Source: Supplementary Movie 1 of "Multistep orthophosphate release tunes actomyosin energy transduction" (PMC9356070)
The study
The authors combine molecular modelling, single-molecule fluorescence, kinetic models of contraction and high-speed atomic force microscopy to study how inorganic phosphate (Pi), a product of ATP hydrolysis, leaves myosin, and how this relates to the force-generating power-stroke.

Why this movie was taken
It belongs to a cell-free single-molecule assay. Heavy meromyosin (HMM, a two-headed motor fragment of rabbit fast muscle myosin) is adsorbed at very low density to a silanized coverslip, which is then blocked with bovine serum albumin (BSA). The solution contains 5 nM Alexa647-ATP, a fluorescent ATP analogue, imaged by TIRF microscopy; white spots are fluorescent nucleotide held at the surface. Four panels, left to right: HMM with 0, 2.7 and 43 mM added Pi, then a control surface coated only with BSA, at 43 mM Pi. Ionic strength was adjusted with KCl. Recordings lasted 15 min at 19.33 frames per second (50 ms exposure); the printed clock here covers about 52 s. Scale bar 5 µm.

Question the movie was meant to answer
Does added phosphate affect the binding of fluorescent ATP to surface-bound HMM, and if so, how?

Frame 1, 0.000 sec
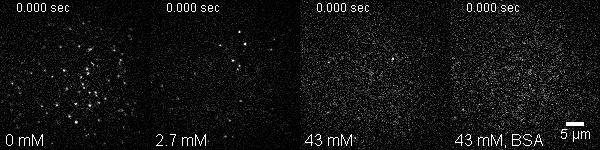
Each HMM molecule carries two myosin heads, and each head has a pocket that binds ATP, splits it and normally holds the products until Pi and then ADP leave. No actin is listed here, and without it Pi release is known to run at only about 0.05–0.1 per second [PMC7806905], so a head can keep its nucleotide for 10–20 s. A bound Alexa647 nucleotide therefore stays put long enough to show as a spot, while free Alexa-ATP diffuses away too quickly. Not every spot need sit in a pocket: in the same kind of assay, events ending at 0.2–0.5 per second were attributed to Alexa-ATP bound elsewhere on myosin [PMC7806905]. The dye cannot tell us whether a head holds ATP, ADP·Pi or ADP. At 5 nM, most heads should be empty at any instant. The experiment asks whether added Pi changes either kind of binding, perhaps by occupying places where ATP's own phosphates dock.

At time zero, HMM without added Pi holds dozens of nucleotides, HMM in 2.7 mM Pi about ten clear ones, and HMM in 43 mM one clear one and a weaker one. The BSA surface shows only a few dim signals, so nonspecific sticking looks low but not absent. The grainier 43 mM panels suggest different contrast scaling, so brightness should not be compared across panels. The ordering fits Pi hindering binding, but faster release or fewer active motors could look the same in one frame.

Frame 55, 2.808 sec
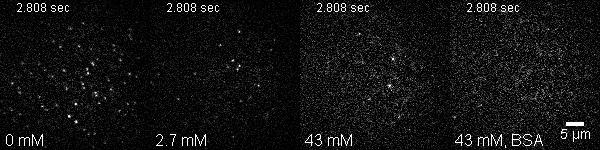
Bound nucleotide is turning over slowly: most occupied sites outlast this 2.8 s interval, as expected of myosin heads that trap hydrolysis products without actin. At 0 mM Pi, many nucleotides stay at the same positions while a minority come and go. At 2.7 mM, one nucleotide near the upper cluster is lost at about 0.6 s, and another arrives apart from the cluster within the first 0.2 s and stays. The loss could be product release or bleaching of the dye.

At 43 mM, both the clear original nucleotide and the weaker one to its left persist throughout, so at least two sites retain nucleotide for seconds in high Pi. A third, weak one is gained at about 0.8 s and is still there. This weakly favours Pi reducing binding over Pi speeding release, though a few sites, some possibly nonspecific, cannot decide it. A brighter spot lights up below the clear one only at 2.7 s, so whether it is stable binding is still open. On BSA most flecks flicker, but a few dim signals keep their positions for the whole interval. Without motor these are probably stuck dye or fluorescent contaminants, so a fixed position alone does not prove myosin binding.

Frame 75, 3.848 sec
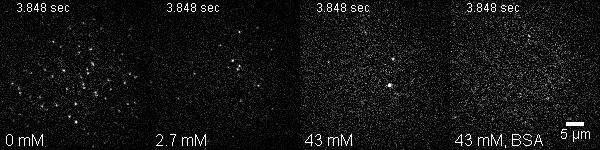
Nucleotide is still being retained in 43 mM Pi 1 s later, and the bright lower site, left open before, now looks like real retention rather than a passing visit. The clear middle site and the weaker one to its left also stay occupied. High Pi therefore does not make every bound nucleotide leave quickly, which again leans towards fewer binding events, although so few sites remain thin evidence. The lower site dips at about 2.9 s and is clearly brighter from 3.0 s. HMM's second head may have caught another nucleotide, but dye fluctuation or a nearby nonspecific molecule could do the same. A spot near the top of this panel lasts only from about 2.7 to 3.2 s, and the weak site gained at 0.8 s is lost by about 3.8 s.

In 2.7 mM Pi the central cluster and the site below it all keep their nucleotides, wavering only within the noise. HMM without added Pi still has by far the most occupied sites, many unchanged. On BSA the dim fixed signals remain, and a brighter fleck appears only in the last frame, too short to count as retention.

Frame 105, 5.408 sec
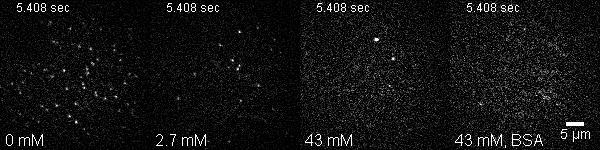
In 43 mM Pi, nucleotide is still arriving at and leaving single sites, so high phosphate does not shut binding off. A new site, above the middle one, gains signal at about 4.1 s, is bright by 4.4 s and stays occupied to 5.4 s. The weaker left-hand site is lost at about 4.1 s, having held its signal for at least 4 s from the start. The lowest site falls at about 5.2 s to roughly a third of its earlier signal and stays at that lower level to 5.4 s. A partial drop would suit one of two nucleotides leaving, as the two-head idea predicts, but a dimmed single dye looks the same. Product release and dye bleaching remain possible at each loss.

In 2.7 mM Pi, the cluster and the site below it hold their nucleotides throughout, as product-trapping heads should. HMM without Pi keeps many nucleotides in place. BSA shows brief flecks beside its dim fixed signals; rare nonspecific binding therefore still matters when so few sites are lit at 43 mM.

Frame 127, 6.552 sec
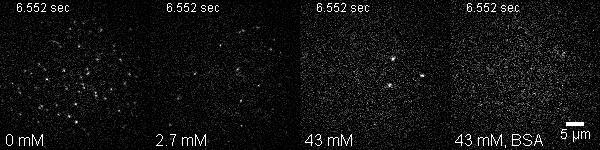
In 43 mM Pi, surface sites still gain and lose nucleotide, yet only two or three are clearly occupied at once. The upper site loses its signal between about 5.4 and 5.5 s, after 1.3 s. That is short for products trapped by actin-free myosin, so bleaching, escape before hydrolysis, binding elsewhere on myosin or sticking to the surface are all possible. The middle site stays occupied throughout, and another spot appears to its right only at about 6.5 s, too late to judge its retention.

The lowest site is back near its earlier brightness by 5.6 s, about 0.4 s after it dimmed, so its drop was probably dye fluctuation rather than release or bleaching. At 5 nM, with ATP-binding rates known for myosin, refilling a given head should typically take minutes.

In 2.7 mM Pi, the cluster loses two nucleotides, one of its close pair at about 5.7 s and an upper one at about 6.4 s, each in one abrupt step as expected of single molecules. HMM without Pi keeps dozens of nucleotides. On BSA flecks come and go while a few dim signals stay fixed.

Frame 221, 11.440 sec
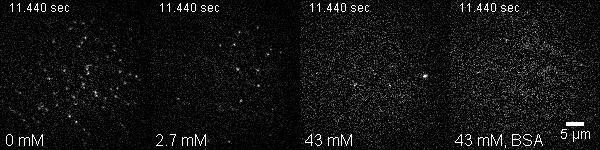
Nucleotide keeps turning over slowly on HMM, and BSA now shows that bright contacts can also occur without motor. Around 9.8 s several strong spots are lit on BSA; they last about 0.6–1.3 s and are gone by 10.6 s, so persistence, not brightness, marks likely myosin binding. In 43 mM Pi, the right-hand spot of 6.5 s lasted only about 0.3 s, and a bright spot at the left is equally brief at about 7.3 s; both could be such contacts.

The middle 43 mM site is dark from about 10.7 s. Having held signal steadily since time zero and then lost it in one step, it fits a head keeping its products for at least 10.7 s, then releasing them or bleaching. The lowest site falls at 7.4 s to a weak but not absent signal, jumps up at 9.8 s and flickers, supporting blinking over repeated refilling. A new right-hand site, about half a micrometre from the lost one, has been lit since about 9.1 s and doubles in brightness at 11.3 s.

In 2.7 mM Pi, the central nucleotide stays while others leave, and a bright one lands to its right at 11.4 s. HMM without Pi still holds dozens, consistent with Pi reducing binding.

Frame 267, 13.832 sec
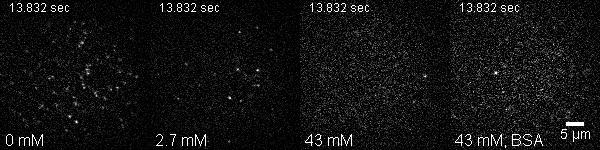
In 43 mM Pi, the surface is now down to one clearly lit site, while HMM without Pi still holds dozens of nucleotides, many at unchanged positions. The right-hand site, lit since about 9.1 s, meets the persistence test: it keeps one position for nearly 5 s. It dims to about a third at 12.5–12.7 s and is bright again by 12.9 s. Dye blinking explains this better than release and refilling, which should be rare at 5 nM, although the switching between two brightness levels would also fit two dyes. The lowest site, after long flickering, is lost between about 13.1 and 13.3 s, through release, bleaching or another dark spell.

In 2.7 mM Pi, the central nucleotide and its right-hand neighbour persist while an upper-left one is lost at about 13.2 s, after at least 13 s. A bright new arrival at 13.7 s is too recent to judge.

BSA catches a strong spot only at 13.8 s, again without demonstrated retention. Sparse occupancy still fits Pi hindering binding, but unequal numbers of active motors remain possible.

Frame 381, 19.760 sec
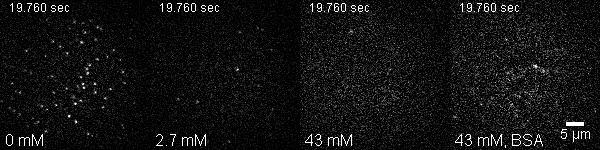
In 43 mM Pi, retained nucleotide becomes undetectable: the right-hand site is dark by 14.2 s, about 5 s after it lit, through product release or bleaching, and no equally clear occupancy replaces it. Part of the emptiness is weaker detection, because from about 15.5 s even the dim fixed signals of this surface blur away together, as when focus drifts. A broad, faint spot near the top emerges from about 18.3 s. Few new captures remain likely, but this stretch alone cannot show it.

BSA's strong spot lasts from 13.8 to 15.0 s, so bright sticking without motor can last about 1 s, and second-long events at 43 mM are weak evidence for myosin binding.

In 2.7 mM Pi, the arrival of 13.7 s is gone within 0.2 s. The site below the central one is lost at about 13.9 s after at least 14 s, and the central site's right-hand neighbour at 19.8 s after 8.3 s, dwells that suit product trapping. The central site itself stays lit. HMM without Pi keeps dozens; many known sites brighten together from about 16.8 s, suggesting better focus or illumination, not a burst of binding.

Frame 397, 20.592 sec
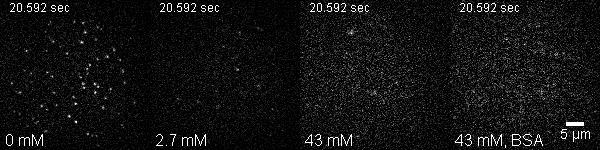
The HMM surface in 43 mM Pi has probably caught a new nucleotide. The spot near the top stays at one position for the whole 0.8 s, at first smeared and standing out more clearly at 20.6 s. Faint signal was already there at about 18.3 s, so its dwell now exceeds 2 s. Its rise looks like an image coming back into focus rather than nucleotide accumulating. It has outlasted the bright sticking seen so far without motor, but dim signals on BSA stay fixed longer, so it is only a candidate for myosin binding.

BSA gives a useful contrast: its strong spot at 19.8 s is gone by 20.0 s, when another lights up about 6 µm away, and that one is gone by 20.2 s. These are probably separate brief contacts of nucleotide with the blocked surface.

In 2.7 mM Pi, the central nucleotide stays bound. Its right-hand neighbour, lost at 19.8 s, stays dark; the weak signal to the lower right is a different site, occupied since the start and still holding. HMM without Pi retains dozens of nucleotides, so the occupancy difference holds, but so does the caveat about unequal active motors.

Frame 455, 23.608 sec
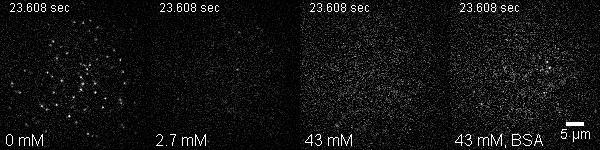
The candidate myosin site near the top in 43 mM Pi has held nucleotide for at least 5 s, from about 18.3 to 23.4 s. Its signal strengthens until about 22 s, as focus on this surface recovers, and then drops in one step, so it is dark by 23.6 s. This abrupt loss fits one molecule leaving or bleaching, though a blink cannot be excluded yet. A head that had trapped its products could behave this way, so high Pi probably still permits occasional capture.

BSA tempers that argument: one spot keeps the same position from 20.9 to 23.6 s and is still lit, so nucleotide can stick without motor for well over 1 s. Other BSA contacts, bright at 22.7 s, are gone by 23.1 s. One 5 s dwell is therefore suggestive, not proof of myosin binding.

In 2.7 mM Pi, the lower-right nucleotide leaves in one step at 23.4 s, after more than 23 s, while the central one persists. Most sites on that surface are weakening together, which points to focus rather than release. HMM without Pi loses a few nucleotides but retains dozens, so the occupancy contrast remains the stronger evidence.

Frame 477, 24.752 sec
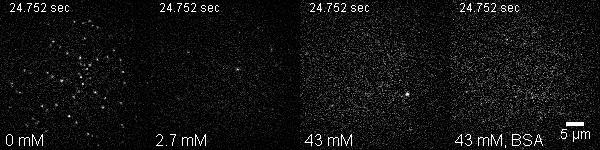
Retained nucleotide is absent from the 43 mM Pi surface for most of this interval. The candidate site near the top stays dark for another 1.1 s, making a short blink less likely than release or bleaching. A contact at the left edge at 23.8 s is gone by 23.9 s, and a bright nucleotide appears at the lower right only at 24.75 s. Its brightness says nothing about whether myosin holds it; its dwell must be seen.

On BSA, the long contact noted at 23.6 s is lost at about 24 s, so it lasted about 3 s. A stronger contact below appears at 23.8 s, fades within about 0.1 s and is gone by 24.1 s. The 5 s dwell at 43 mM therefore exceeds the bright BSA contacts followed so far, but remains one event, and BSA's dim signals stay fixed for longer.

In 2.7 mM Pi, the central nucleotide and an upper-right one persist. The upper-right one is no new capture: it has held signal since the start and only flickers. The sites on this surface are still dimmer than before, so its apparent sparseness is partly poor detection. HMM without Pi still holds dozens.

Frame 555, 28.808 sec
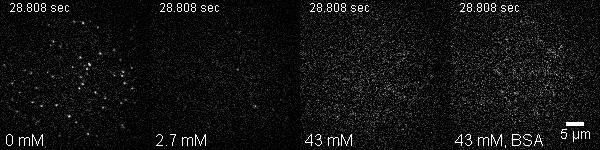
HMM in 43 mM Pi makes only short contacts with nucleotide in this interval, with no clear sign of the long product-trapped state. The bright lower-right nucleotide from 24.75 s lasts only about 0.3 s; a weaker one holds its place for about 1.5 s (25.2–26.7 s) and another for about 1 s (27.5–28.5 s). They look like the passing contacts on BSA, though early escape from a head, binding elsewhere on myosin or bleaching could look the same.

BSA also holds signal at one upper position at 26.1 and 26.8 s, weakens there near 27.4 s and recovers by 28.1 s. Blinking of a stuck dye or repeated sticking at a surface defect could do this, so a dark gap followed by recovery at one position does not point to myosin.

In 2.7 mM Pi, all sites fade and blur together, faintest at about 27 s, then begin to return. That is a focus change, not a wave of release: the central nucleotide stays in place throughout. The upper-right one, lost at about 26.7 s after more than 26 s, does not return with the others. HMM without Pi keeps dozens, losing one left of centre at about 26.7 s. The contrast in sustained occupancy therefore still fits Pi hindering binding.

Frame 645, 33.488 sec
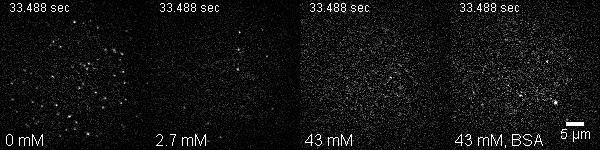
HMM in 43 mM Pi now shows no more retained nucleotide than a surface without motor. No site there stays brightly lit from 28.8 s, and one faint spot appears only at 33.5 s. BSA meanwhile catches two nucleotides at about 31.4–31.6 s, the right-hand one stronger, and both still hold their positions at 33.5 s. Bright nonspecific sticking can therefore last at least 2 s here, whereas an earlier BSA spot at 31.2 s is gone at the next time point. Any specific capture at 43 mM is now indistinguishable from this background.

HMM in 2.7 mM Pi still retains nucleotide and captures more. As focus recovers, the central site and the one above it return to full brightness; both have been occupied since time zero, so neither is a new arrival. Others to the right and far below do appear during this interval and stay, and one between the two column sites is captured at 32.7 s. HMM without Pi keeps dozens, with some exchange. This graded occupancy fits Pi hindering capture, although fewer active motors could give the same ordering.

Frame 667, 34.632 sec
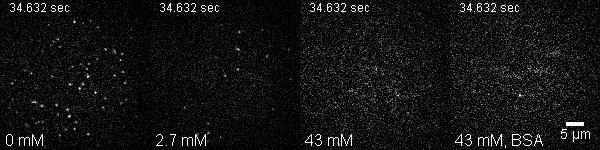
The BSA surface, which has no motor, holds nucleotide longer than the HMM surface does in 43 mM Pi over this interval. The lower BSA site stays lit to 34.6 s, now about 3.2 s after it was caught at 31.4 s, while the strong nucleotide at its right dims at 33.7 s and is gone by 33.9 s, so it stuck for about 2.2 s. An upper BSA signal, lit at 33.4 s, weakens by 34.1 s, recovers at 34.3 s and is then lost. It lies where the 3 s contact of 20.9–24 s was seen, so this patch of blocked surface probably catches nucleotide repeatedly.

HMM in 43 mM Pi loses its faint spot by 33.7 s, and only doubtful flecks follow, so myosin capture remains unproven there.

In 2.7 mM Pi, all three nucleotides in the central column persist; the middle one, caught at 32.7 s, has been retained for 1.9 s. Another to their left, caught at 34.5 s, is too recent to judge. HMM without Pi still holds dozens, with slow exchange. Occupancy still falls with rising Pi, but dwell times at 43 mM cannot show whether Pi slows binding or speeds release.

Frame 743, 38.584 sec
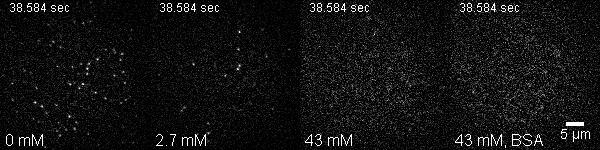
HMM in 2.7 mM Pi is still capturing and retaining nucleotide, so low-millimolar Pi leaves binding possible. All three nucleotides in the central column remain, and the one to their left, too recent to judge before, has now lasted about 4 s. Another, farther left, arrives at 35.8 s and stays. At the same moment a second nucleotide lands beside the lowest column site, 1.2 µm away, far too wide for the two heads of one HMM. Its position matches, within a few hundredths of a micrometre, the one that lost nucleotide at 5.7 s. Probably the same motor has refilled after 30 s, which shows that a myosin in 2.7 mM Pi can stay active between captures.

HMM in 43 mM Pi shows only passing contacts: the brightest holds position from 34.9 to 36.0 s, and later spots are isolated. BSA's lower site stays lit until 36.5 s, raising bright nonspecific sticking to about 5 s and matching the longest recent candidate at 43 mM, and a new BSA contact lights at 37.3 s. HMM without Pi still holds dozens, with slow exchange. Sustained occupancy still falls as Pi rises, which favours hindered capture but does not exclude unequal motor numbers.

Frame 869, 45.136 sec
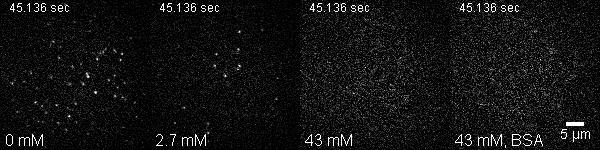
HMM in 2.7 mM Pi exchanges nucleotide briskly in this interval, with captures at least matching losses, so its heads remain capable of binding. Two new nucleotides settle left of the central column, the lower at 41.8 s and the upper at 42.5 s, and both are still held at 45.1 s. They lie about 3 µm apart, so they must be on separate molecules. A third arrival, to the right, lasts 2 s (41.4–43.4 s), within the range of nonspecific sticking, and one farther down on the right is caught at 43.0 s and stays. Older sites at the right, left and lower left are lost at 40.4, 43.2 and 43.9 s, after about 5–11 s. The column persists.

HMM in 43 mM Pi shows mostly faint flecks, with one weak spot holding its place for just under 2 s from 42.8 s. BSA catches nucleotide too: the contact of 37.3 s lasts 1.9 s, a bright one follows at 39.9 s for about 0.5 s, and a third flickers at one place for 2.6 s. Without Pi, HMM keeps dozens with slow exchange. Because KCl was used to adjust ionic strength, general salt weakening of binding is a less likely cause than Pi itself, possibly through competition at the nucleotide pocket, though unequal active motors remain possible.

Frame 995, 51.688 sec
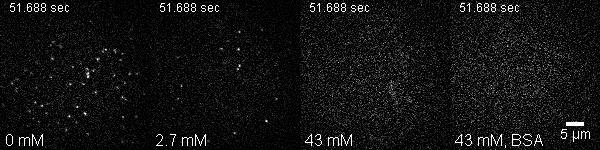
HMM in 2.7 mM Pi is exchanging nucleotide one molecule at a time. Of the two late arrivals left of the column, the lower leaves at 47.6 s and the upper at 49.6 s, after 5.8 and 7.1 s. The older nucleotide nearer the column leaves at 50.2 s, after 15.7 s. Such dwells suit product trapping by actin-free myosin, where Pi release runs at about 0.05–0.1 per second [PMC7806905], ended here by release or bleaching. New nucleotides land just above those sites at 46.6 s and far to the lower right at 47.8 s; both are retained, while the column persists.

HMM in 43 mM Pi holds one dim signal from about 45 s, at the place where a nucleotide sat until 4.1 s, and otherwise passing flecks. BSA looks empty, but its long-lived dim signals blur out together from about 44–46 s, so it has probably lost focus and is no clean zero here. HMM without Pi retains dozens. The ordering has thus held for 52 s, so Pi probably hinders binding, if motor numbers are similar. The nucleotide pocket is not the only possible place of competition. Models also consider secondary Pi sites on myosin outside it [PMC12454480], from which Pi might displace Alexa-ATP; these spots cannot distinguish the two.

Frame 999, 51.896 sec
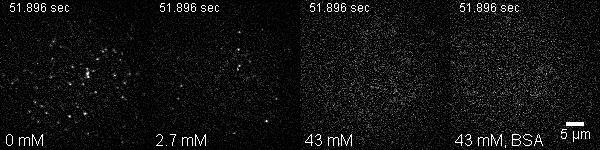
No clear binding or release event can be resolved over this last 0.2 s, as expected when actin-free heads hold nucleotide for seconds. HMM in 2.7 mM Pi keeps its central column, the two faint nucleotides to the left and the bright one at the lower right. A site just left of the column goes dark only at the end; it flickered in the same way half a second earlier and recovered, so a blink is likelier than a loss. HMM without Pi holds dozens, with individual dyes flickering.

In 43 mM Pi, a faint haze several micrometres wide is gone within 0.1 s. It is too diffuse for a nucleotide fixed on one head, so it is probably dye drifting near the surface, or noise. BSA shows nothing, but it has gone out of focus, so its earlier contacts are the fairer background.

The movie thus ends with occupancy falling as Pi rises, and 43 mM resembling BSA as seen earlier. Reduced capture is the likeliest reading, since the 2.7 mM sites still hold nucleotide for seconds. Confirming it would need the full 15 min dwell times and, ideally, recovery of binding on the same surface after Pi washout.

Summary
Each HMM head captures a fluorescent ATP, and without actin it is known to release Pi at only about 0.05–0.1 per second [PMC7806905], so slow turnover appears as fixed spots. HMM without Pi held about 40 clear nucleotides at any time from 0 to 51.9 s, exchanging a few at a time. HMM in 2.7 mM Pi held about 8 on average, appearing sparsest near 24–28 s partly because that surface blurred. Its central site and the one above it stayed occupied throughout, most losses were single steps after 5–25 s, and one position lost nucleotide at 5.7 s and refilled at 35.8 s. HMM in 43 mM Pi averaged fewer than one bright site: one stayed lit from 0 to 10.7 s, another from about 2.7 to 13.2 s, and a candidate lasted at least 5 s to 23.4 s, after which only contacts of under 2 s and dim signals were seen. BSA caught bright nucleotide for mostly 1–2 s but once for 5.2 s (31.3–36.5 s), and carried dim signals fixed for tens of seconds, so a few seconds of dwell need not involve myosin. Focus drifted on 43 mM (15.5–21 s), 2.7 mM (faintest at 27 s) and BSA (after 44 s).

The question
The movie answers it partly. Added Pi goes with less nucleotide bound to surface HMM. Counting clear events of at least 0.5 s, about 97 arrived without Pi, 29 at 2.7 mM, 8 at 43 mM and 11 on BSA, so 43 mM is near background. Median dwells, cut short by the movie's ends, were similar at 0 and 2.7 mM (about 8 and 6 s), which favours reduced capture over faster release. The frames at 0.0, 34.6 and 51.9 s show the ordering; 6.6 s shows that 43 mM does not abolish binding. One field per condition cannot exclude unequal active motors, and low counts at 43 mM leave dwell times uncertain. Nor can the spots show whether Pi acts at the nucleotide pocket or at secondary Pi sites on myosin, which other models consider [PMC12454480].

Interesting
1. About 13 of 41 clear sites without Pi, and two at 2.7 mM, stayed lit for the whole 52 s. Release at 0.05–0.1 per second would leave about 3 of 41 or fewer. They could be slow heads, inactive heads holding nucleotide, several molecules together or fluorescent contaminants. Confidence is moderate that they exist, low on cause. Chase with unlabelled ATP, with and without actin, and count bleaching steps.

2. HMM in 43 mM Pi loses sustained bright occupancy after 23.4 s, even though focus has recovered by then. Bleaching or photodamage to motors could outpace slow refilling, or this could be chance among few events. Confidence is low. Compare fresh fields and shuttered illumination, then wash out Pi.

3. Some contacts on HMM last only 1–3 s (43 mM, 4.1–5.4 s; 2.7 mM, 41.4–43.4 s). Earlier work attributed a 0.2–0.5 per second phase to ATP bound to myosin outside the active site, since it survived blocking the site [PMC7806905], but BSA sticking overlaps these dwells. Confidence is low. Compare long dwell-time distributions at several Pi concentrations on BSA and on HMM whose active sites are blocked by ADP-vanadate; if Pi removes the short events from blocked HMM, it competes at sites outside the pocket.

